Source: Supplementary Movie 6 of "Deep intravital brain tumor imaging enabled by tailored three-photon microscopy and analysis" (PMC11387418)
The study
The authors build a three-photon microscopy workflow with adaptive optics, deep-learning denoising and machine-learning segmentation, and use it to film human glioblastoma cells in the cortex and white matter of living, anaesthetised mice.

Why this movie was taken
It is an example of tumour cell division in the corpus callosum, a deep white matter tract. Patient-derived S24 glioblastoma cells carrying membrane-bound GFP were injected into the cortex of adult nude mice. One cell is followed over 180 min at 985-1010 µm depth; the methods give one volume every 20 min for time-lapses. It is shown as a processed 3D rendering, not raw fluorescence. Colours are assigned by the authors: green for the cell before division, yellow for daughter cell 1, purple for daughter cell 2. The box axes are in µm. The file opens with a title card; view changes may come from the rendering rather than the cell.

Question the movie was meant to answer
Can the division of a single tumour cell be followed this deep in the living brain, and what do the cell body and its processes look like before and after it?

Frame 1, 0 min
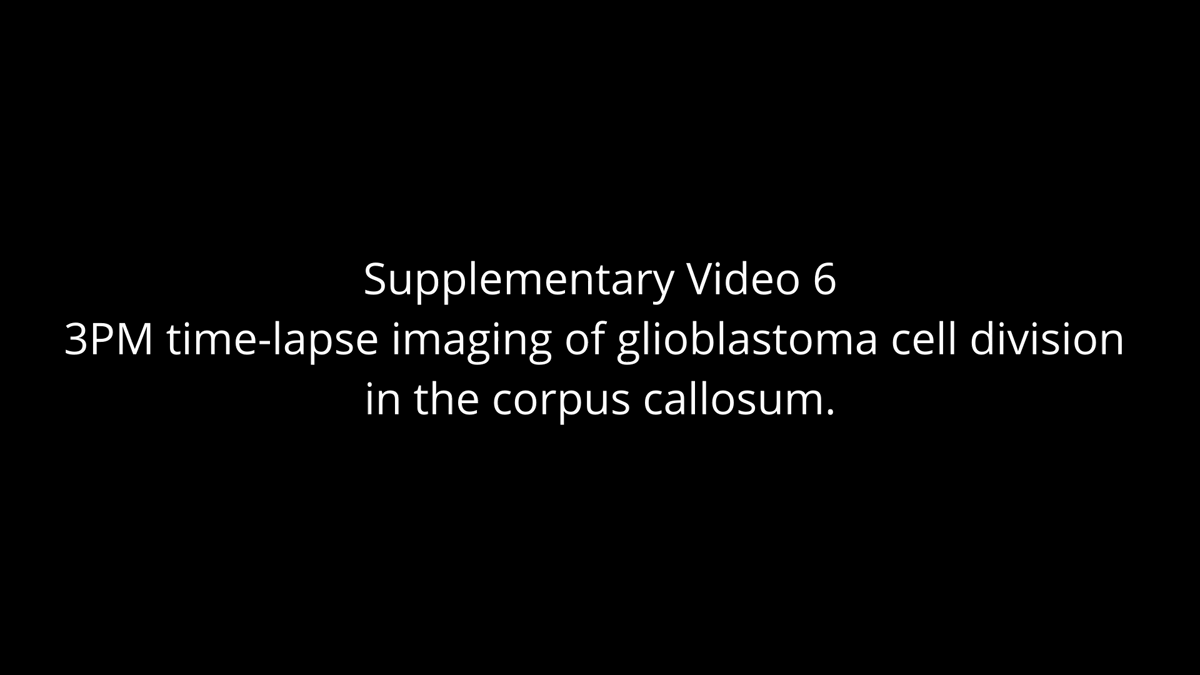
The system is a human glioblastoma cell living inside the mouse corpus callosum, the tract of largely myelinated axons that joins the two hemispheres, along with glia and blood vessels. Glioblastoma cells are known to use such tracts as invasion routes, and many extend long, thin membrane processes, including tumour microtubes, that probe the tissue and can link cells into networks. Membrane-bound GFP in these S24 cells should outline both soma and processes, but it reports neither chromosomes nor spindle, so mitosis will have to be inferred from cell shape.

In a typical division, the cell rounds as its actomyosin cortex stiffens and osmotic pressure rises, the spindle separates the chromosomes, and a contractile ring cleaves the cytoplasm. In culture this takes roughly an hour. A process-bearing cell packed among axons poses an extra question: does it withdraw its processes to divide, or keep them and pass them to its daughters? Sampling every 20 min may catch rounding and separation but could miss furrowing.

The cell's state is still unknown, because this frame holds only the title, naming a glioblastoma division in the corpus callosum; the starting soma and processes have yet to appear.

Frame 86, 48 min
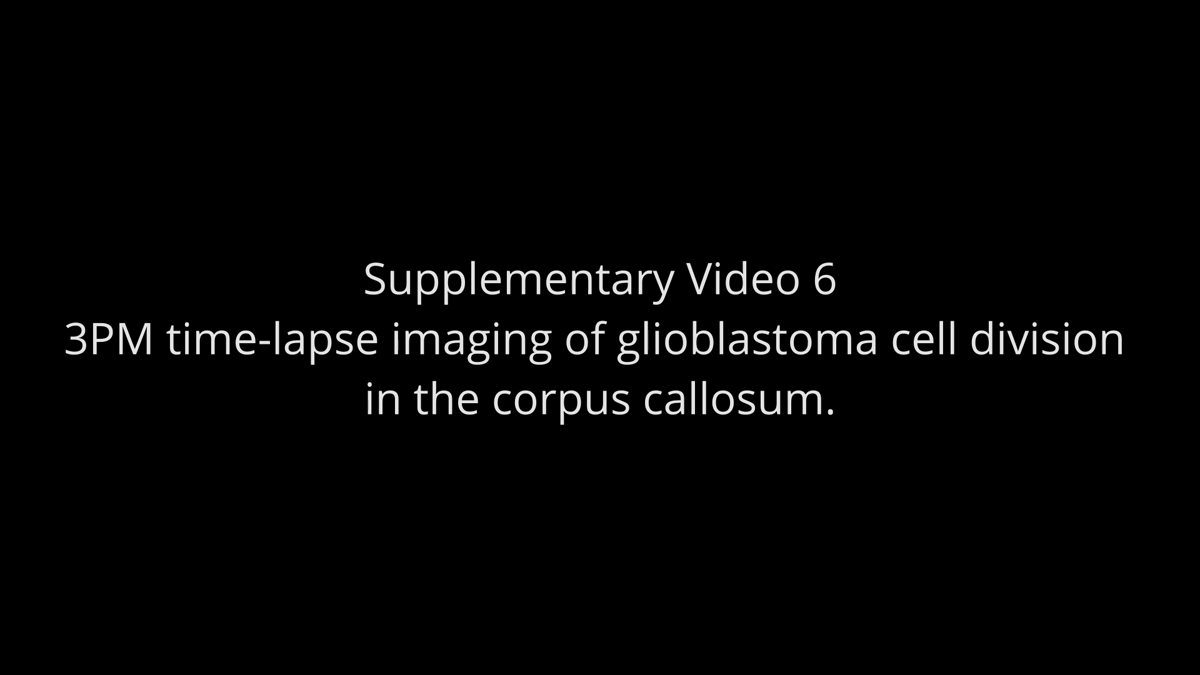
The glioblastoma cell is still out of sight, so this interval says nothing about whether it has begun to round up, withdraw its processes or divide. Only the title is present, slightly dimmer and probably fading out before the rendering begins.

The 48 min label should not be read as time elapsed in the tissue: it is worked out from the frame number, and the title card uses up part of that count. The cell has therefore not been shown to spend 48 min in interphase or to pass through mitosis unseen. Timing of the division will have to come from any clock in the rendering itself, set against the 20 min sampling. The first view of the mother cell's soma and processes remains the baseline for judging what changes as it divides.

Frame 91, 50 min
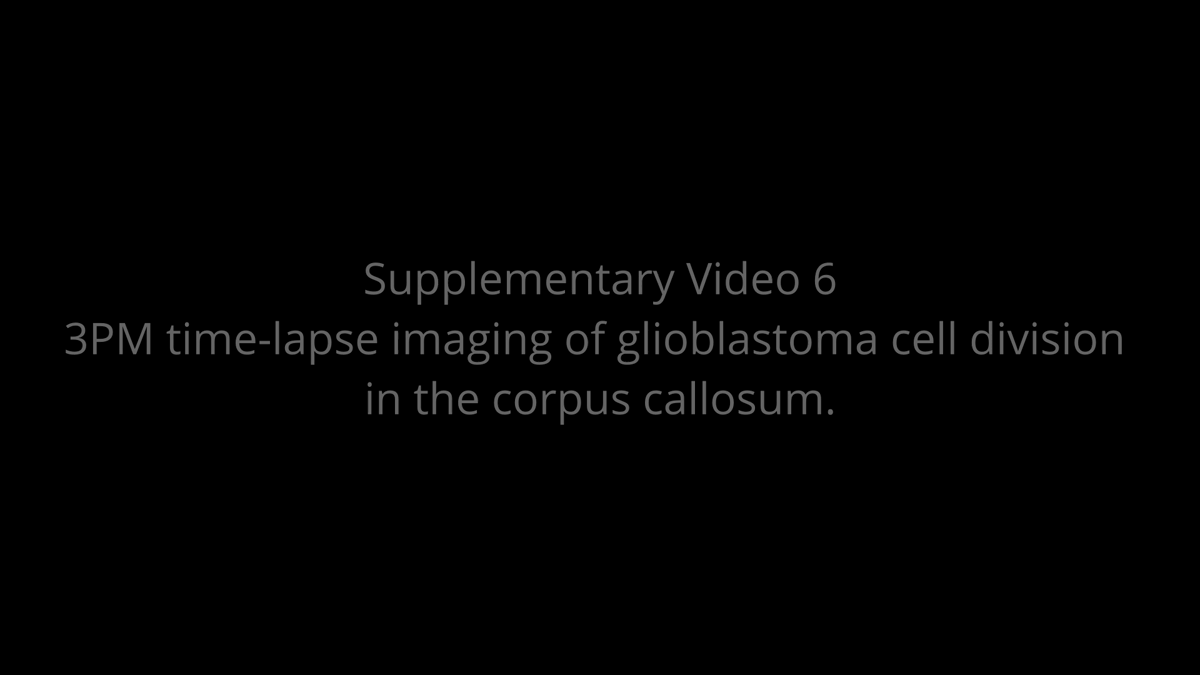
The glioblastoma cell has not yet appeared, so its soma, its processes and its stage in the cell cycle all remain unknown. Only the title is present, and its steady dimming confirms the fade-out suspected in the last note; it is an editing transition and carries no information about GFP or the health of the cell.

When the mother cell does come into view, the most telling feature will be how its soma relates to its processes. A compact, rounded soma would suggest that it is already preparing to divide, whereas an elongated one drawn out into processes would fit an interphase cell, possibly one migrating along the tract. Shape alone cannot settle this, since a cell squeezed between axon bundles may round incompletely, and a resting cell can also be compact.

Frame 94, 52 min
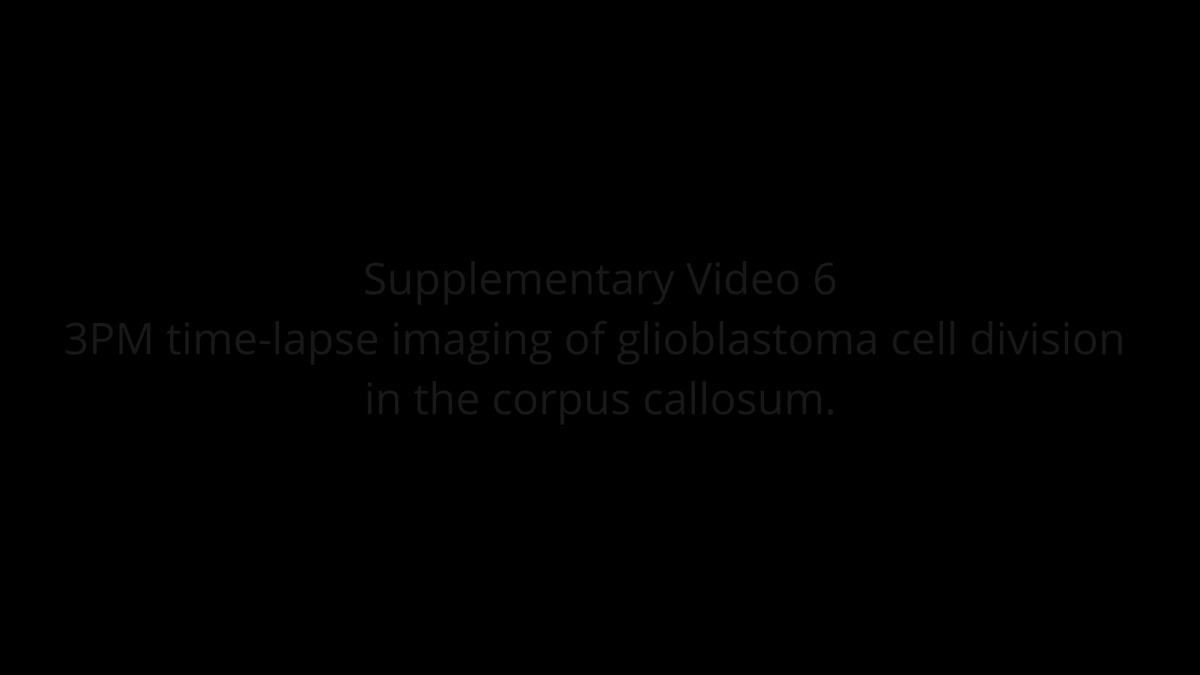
The glioblastoma cell is still not on view, so nothing can yet be said about whether it is in interphase, rounding or dividing. The title has almost gone, and even with the frame strongly brightened no trace of a soma or process lies behind it, so the mother cell's starting shape still has to come from the rendering that follows.

One limit on that rendering matters for the biology: only the tumour cells carry GFP, so the axons, myelin and host glia around the dividing cell will probably be invisible. Any effect of the tract on the cell, such as steering its processes or the axis along which its daughters separate, will have to be inferred from the cell's own shape and orientation.

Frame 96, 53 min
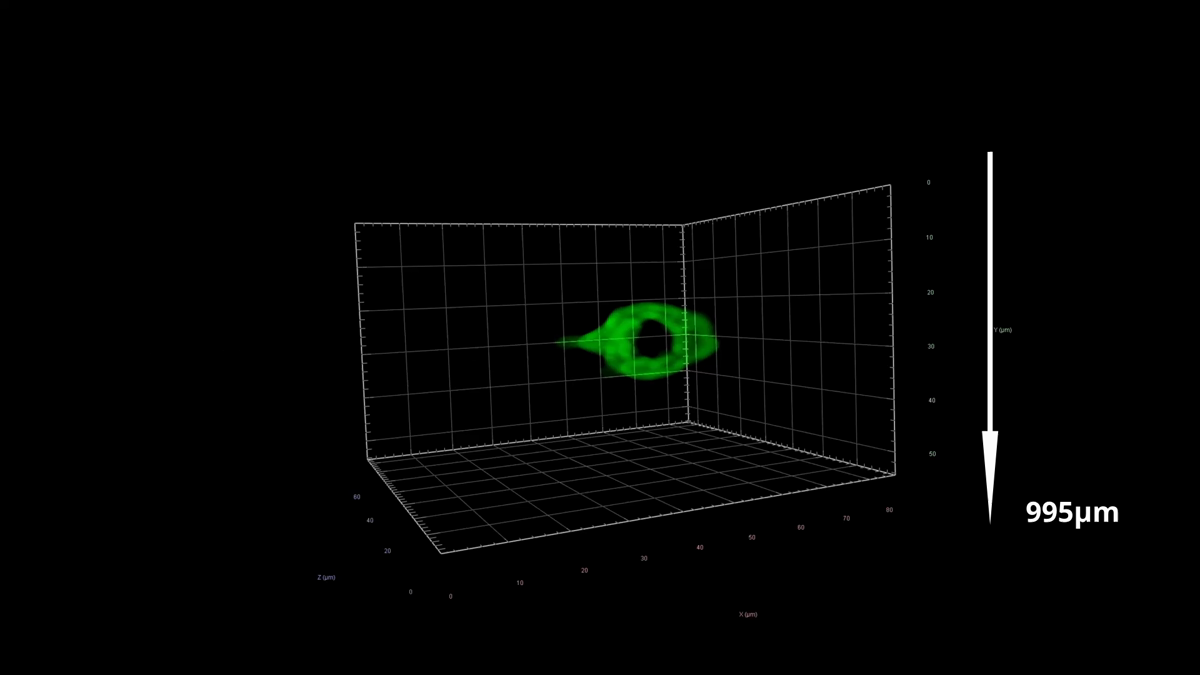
The glioblastoma cell is a single, undivided cell, with a plump soma tapering at one pole into a fine process and ending bluntly at the other. The whole cell is only about twice as long as it is wide, whereas the invading cells in this study's Supplementary Movie 4 are drawn out to at least four times their width. This one may therefore be partly rounded on its way into mitosis, although a compact interphase cell would look the same. The process may be anchoring the cell or probing the tract, but one view cannot show whether it is extending or withdrawing. Its tip fades out, so a thinner continuation may be undetected.

GFP surrounds a rounded void that is probably the nucleus. The broad signal around it suggests that internal membranes and cytoplasm carry GFP too, beyond the cell surface. This refines my first note: chromosomes remain unlabelled, but the void may outline the nucleus in negative. A mitotic spindle region can also exclude membranes, so the void does not prove an intact nuclear envelope.

At the marked 995 µm depth, this is the baseline; no division has occurred yet.

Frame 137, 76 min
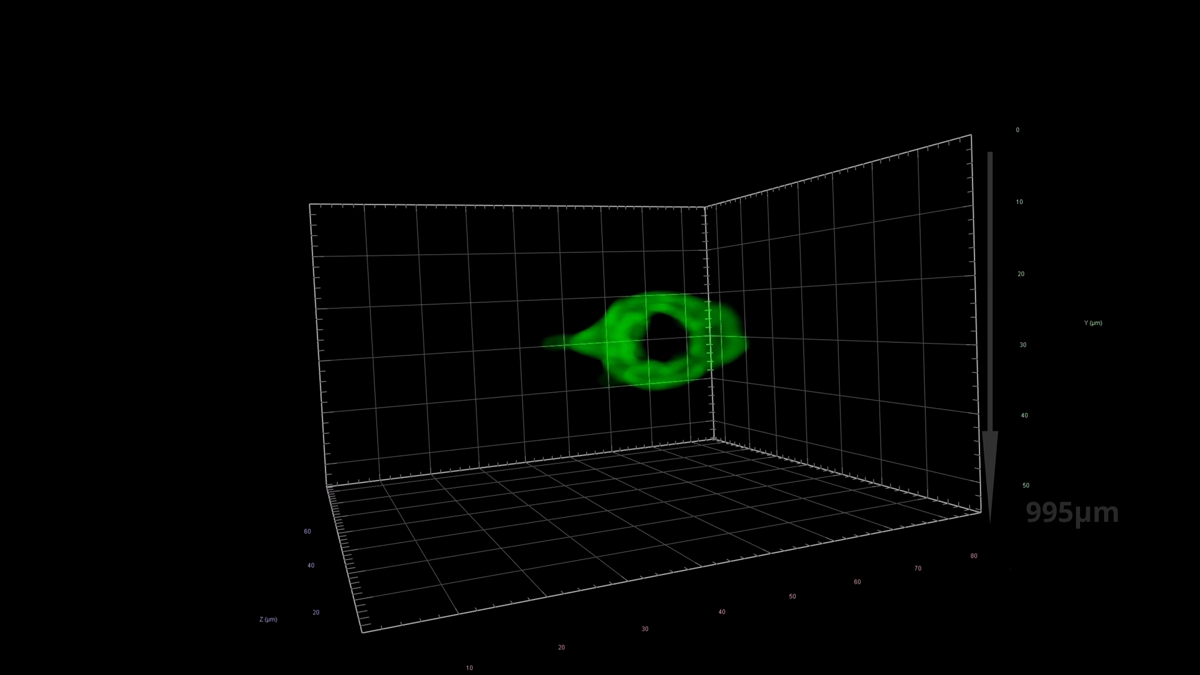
The glioblastoma cell shows no biological change over this interval. Soma, process and bounding box enlarge together as the view closes in, so the cell is not swelling or rounding up. The process keeps its length relative to the soma, giving no sign of withdrawal before division. This is a single recorded volume seen from a moving viewpoint, so the unchanged shape does not show that the cell stayed still for 23 min.

The closer view adds detail to the baseline. By the box axes, allowing for perspective, the soma is about 15 µm across its short axis and the void about 7 µm, a plausible size for a nucleus. Soma and visible process together reach only about 30 µm. The patchy GFP between the void and the cell edge fits membrane-rich cytoplasm, perhaps ER and Golgi, though processing could add to the texture. The cell is not truly ring-shaped: membrane above and below the nucleus is probably too faint or too poorly sampled to be rendered.

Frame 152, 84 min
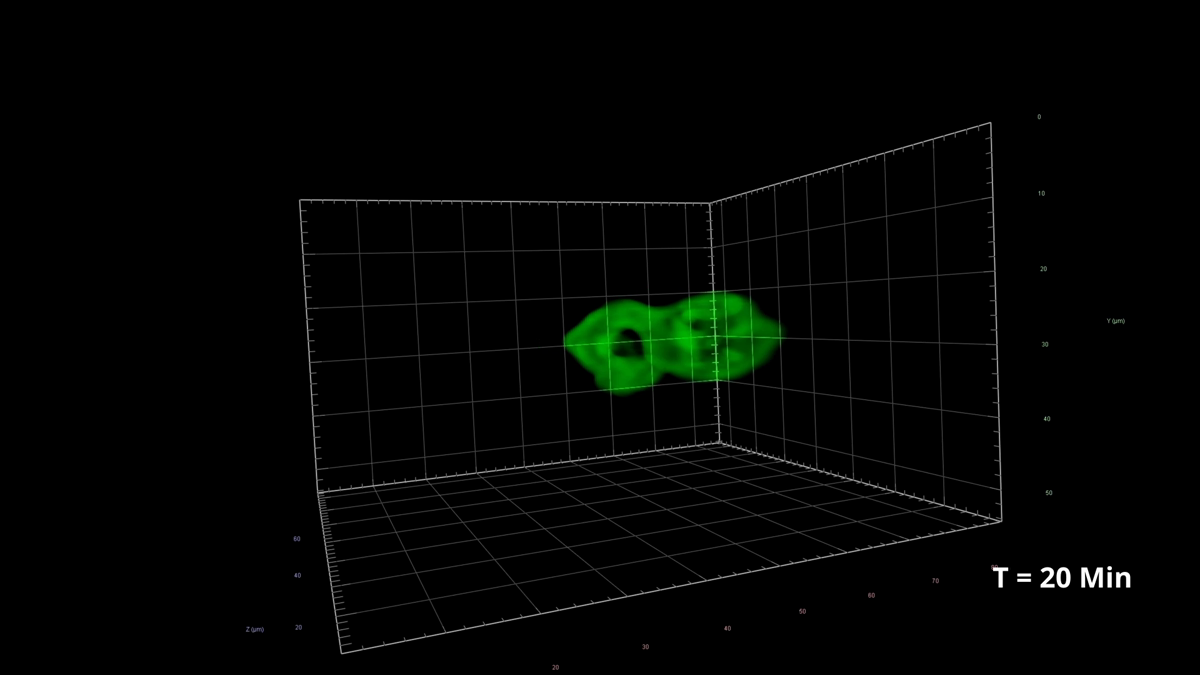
The glioblastoma cell is now dividing: between 0 and 20 min on the movie's clock, its single soma has become two similar lobes, each about 14 µm across, joined by a broad waist of about 10 µm. This fits late anaphase or early cytokinesis, with spindle elongation pushing the poles apart and an actomyosin ring probably drawing in the middle. The lobes still look continuous, so abscission is unlikely, although a projection could hide a deeper furrow. A dim strip crosses the waist, perhaps a membrane-poor zone where the furrow is closing.

The large central void has given way to a smaller one in one lobe and patchy dark regions in the other, probably the separating chromosome masses. Furrowing within 20 min suggests that the cell was already in or entering mitosis at 0 min. A brief, fully rounded metaphase could have passed between the two samples.

The division axis follows the former process, as expected if cell shape guided the spindle. That process is now just a pointed tip, either retracted or thinned below detection, while the opposite, formerly blunt pole has become pointed. The cell's overall length hardly changes, at about 30 µm.

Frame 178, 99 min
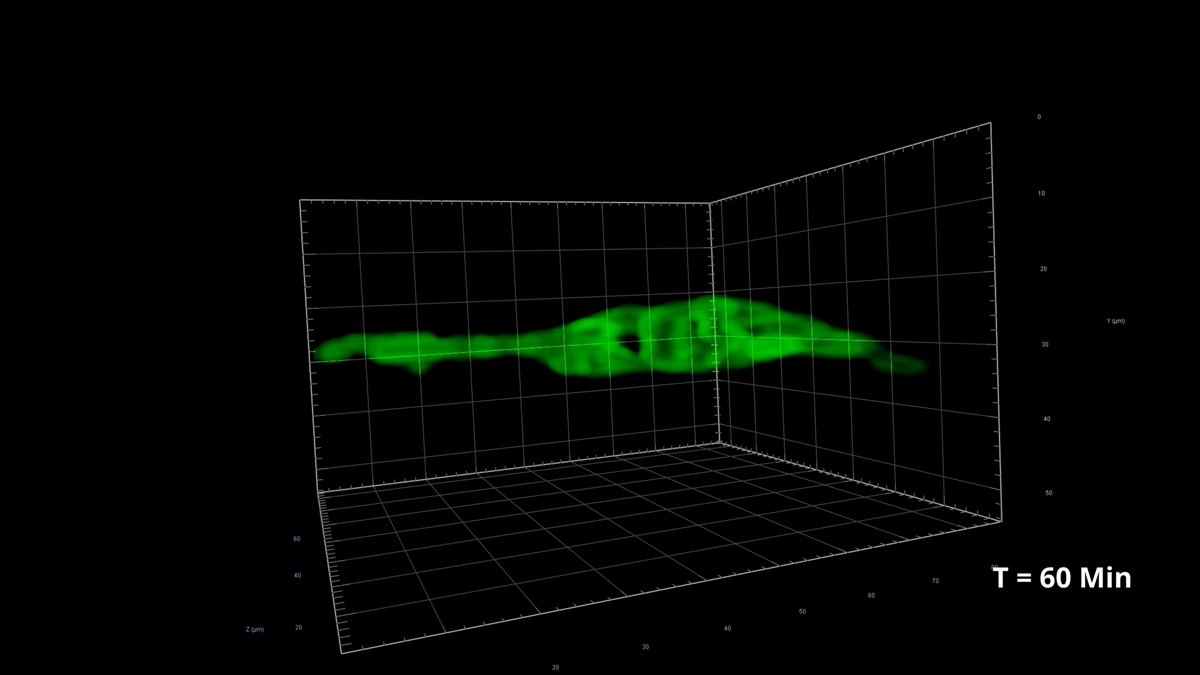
The glioblastoma cell or its two new daughters respread into an elongated shape, sending processes out from both poles while the waist between the lobes fills in. The whole structure lengthens from about 30 µm to roughly 60 µm by 40 min on the movie's clock, and to about 90 µm by 60 min. By then one process spans about 35 µm and reaches the box edge, so it may continue further. The opposite one is shorter and ends in a faint, detached-looking segment, probably joined by a neck too thin to render.

Such rapid extension could be cytoplasm and membrane refilling thinned processes that persisted, as when cultured cells respread along retraction fibres, or new outgrowth guided by the tract. Both outcomes have precedents: human neuroepithelial cells retract the process for mitosis and each daughter grows a new one (PMC5290330), and dividing glioma stem cells in brain slices pause, then their daughters move apart rapidly in opposite directions (PMC6503361).

The filled waist does not mean that cleavage failed. At both 40 and 60 min a dim transverse strip, flanked by brighter GFP lines, crosses the soma where the waist had been. Two daughters pressed together would look like this, with the strip as the cleft between their membranes, although it could instead be a membrane-poor zone inside one cell.

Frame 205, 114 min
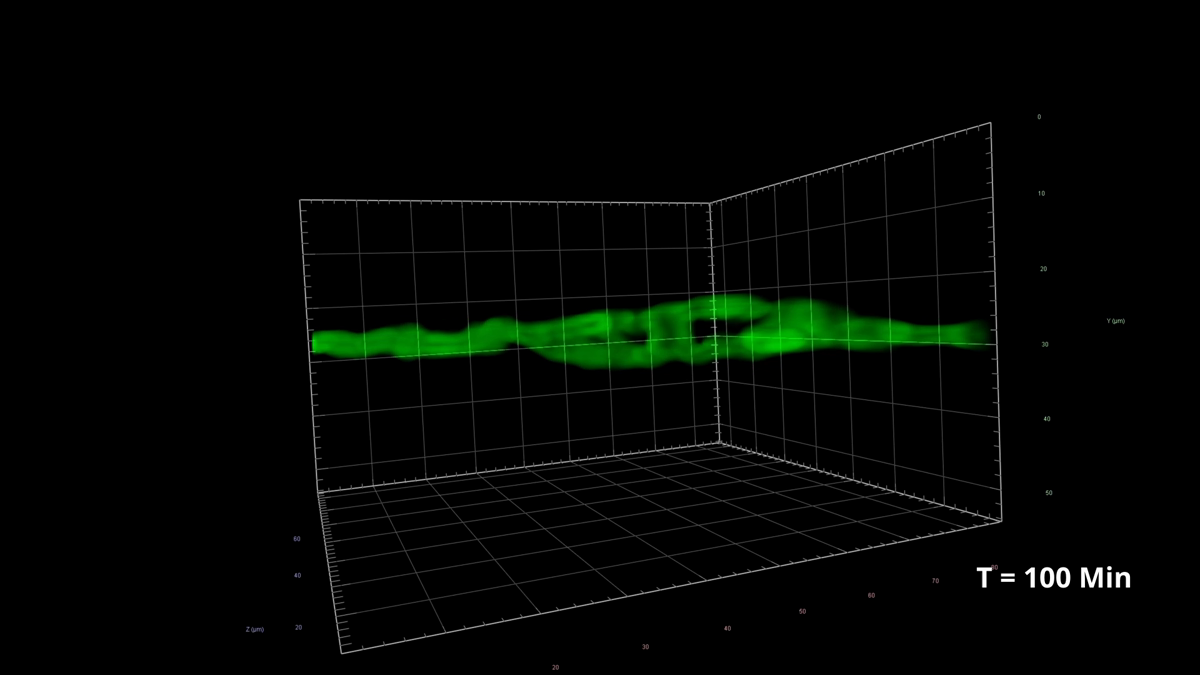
The glioblastoma structure keeps stretching into a slender bipolar form, probably moving cytoplasm and membrane from its soma into both processes. Between 60 and 80 min on the movie's clock, the shorter process lengthens until it nearly reaches the far side of the box, while the longer one still meets the opposite edge. The structure then spans the field from side to side, nearly 100 µm, so any further lengthening could not be seen. At 80 min a narrow neck joins the shorter process to its swollen tip, supporting the idea that the faint segment at 60 min was connected. By 100 min that process is more even in width and the soma has thinned to about 8 µm.

Two dark gaps, separated by a GFP-bearing bridge, now lie along the soma. They could be two daughter nuclei, but the gaps were mostly indistinct at 80 min, so they could also be spaces between strands of cytoplasm or weakly sampled regions.

No furrow indents the outline, but the bridge sits where the waist was at 20 min and still carries the dim transverse strip at its centre. This favours two daughters lying end to end since about 20-40 min over a furrow that relaxed. In other human cells the final cut commonly follows about an hour or more after midbody formation (HeLa about 1 h; PMC9603694), so a connecting bridge could remain throughout.

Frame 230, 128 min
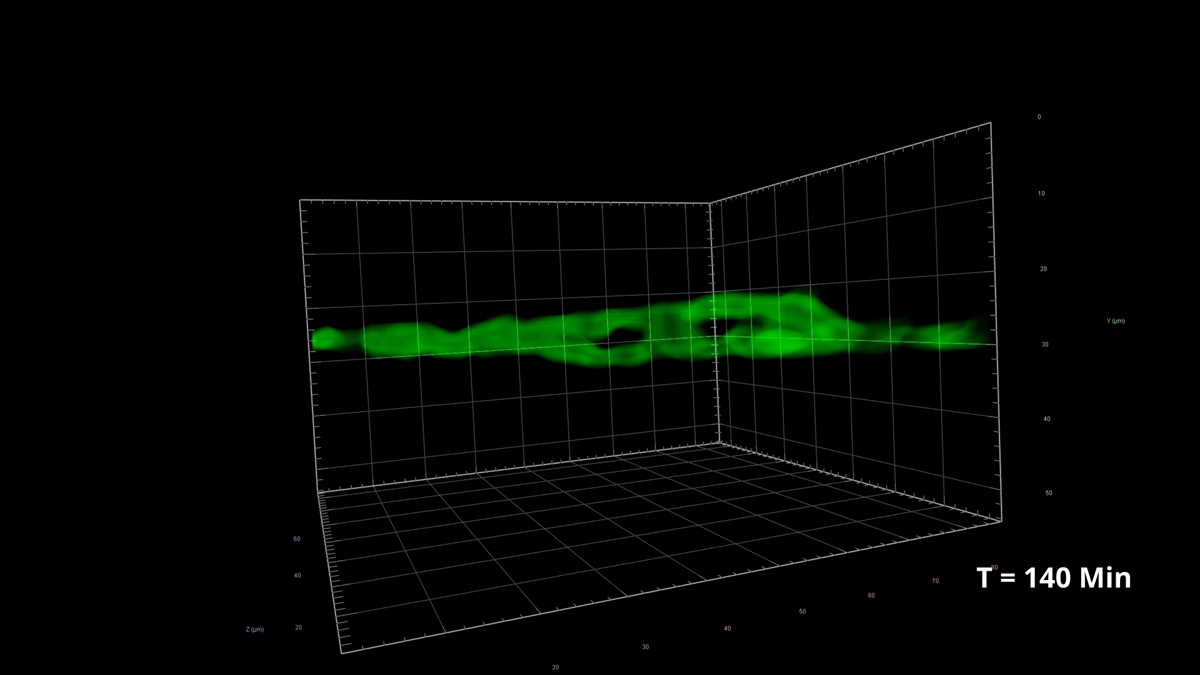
The glioblastoma structure becomes uneven along its processes while its soma regains a little bulk. Between 100 and 120 min on the movie's clock, the longer process is pinched almost to nothing just short of a bulb at the box edge, and the shorter one thins to a faint neck before a distal swelling. The soma gains a steep shoulder where the shorter process leaves it. GFP signal rises by about a tenth in the soma and falls somewhat in the shorter process but not in the longer one, so some material may have moved back from the shorter process alone. Such beading fits local transport or changing membrane tension, and the necks are probably too thin to render rather than severed. Both ends still meet the edge of the recorded field, so the movie cannot show whether stretching has stopped.

The two dark gaps persist, the one toward the longer process now more clearly ringed by GFP and the band between them broader. The dim strip still crosses that band at the former waist, which further supports two daughters, each with its own nucleus. Both gaps are smaller than the original void and could still lie between strands of cytoplasm.

The clock reaches 140 min at the end of this interval, but the cell drawn is still that of 120 min, so nothing can yet be said about the next 20 min.

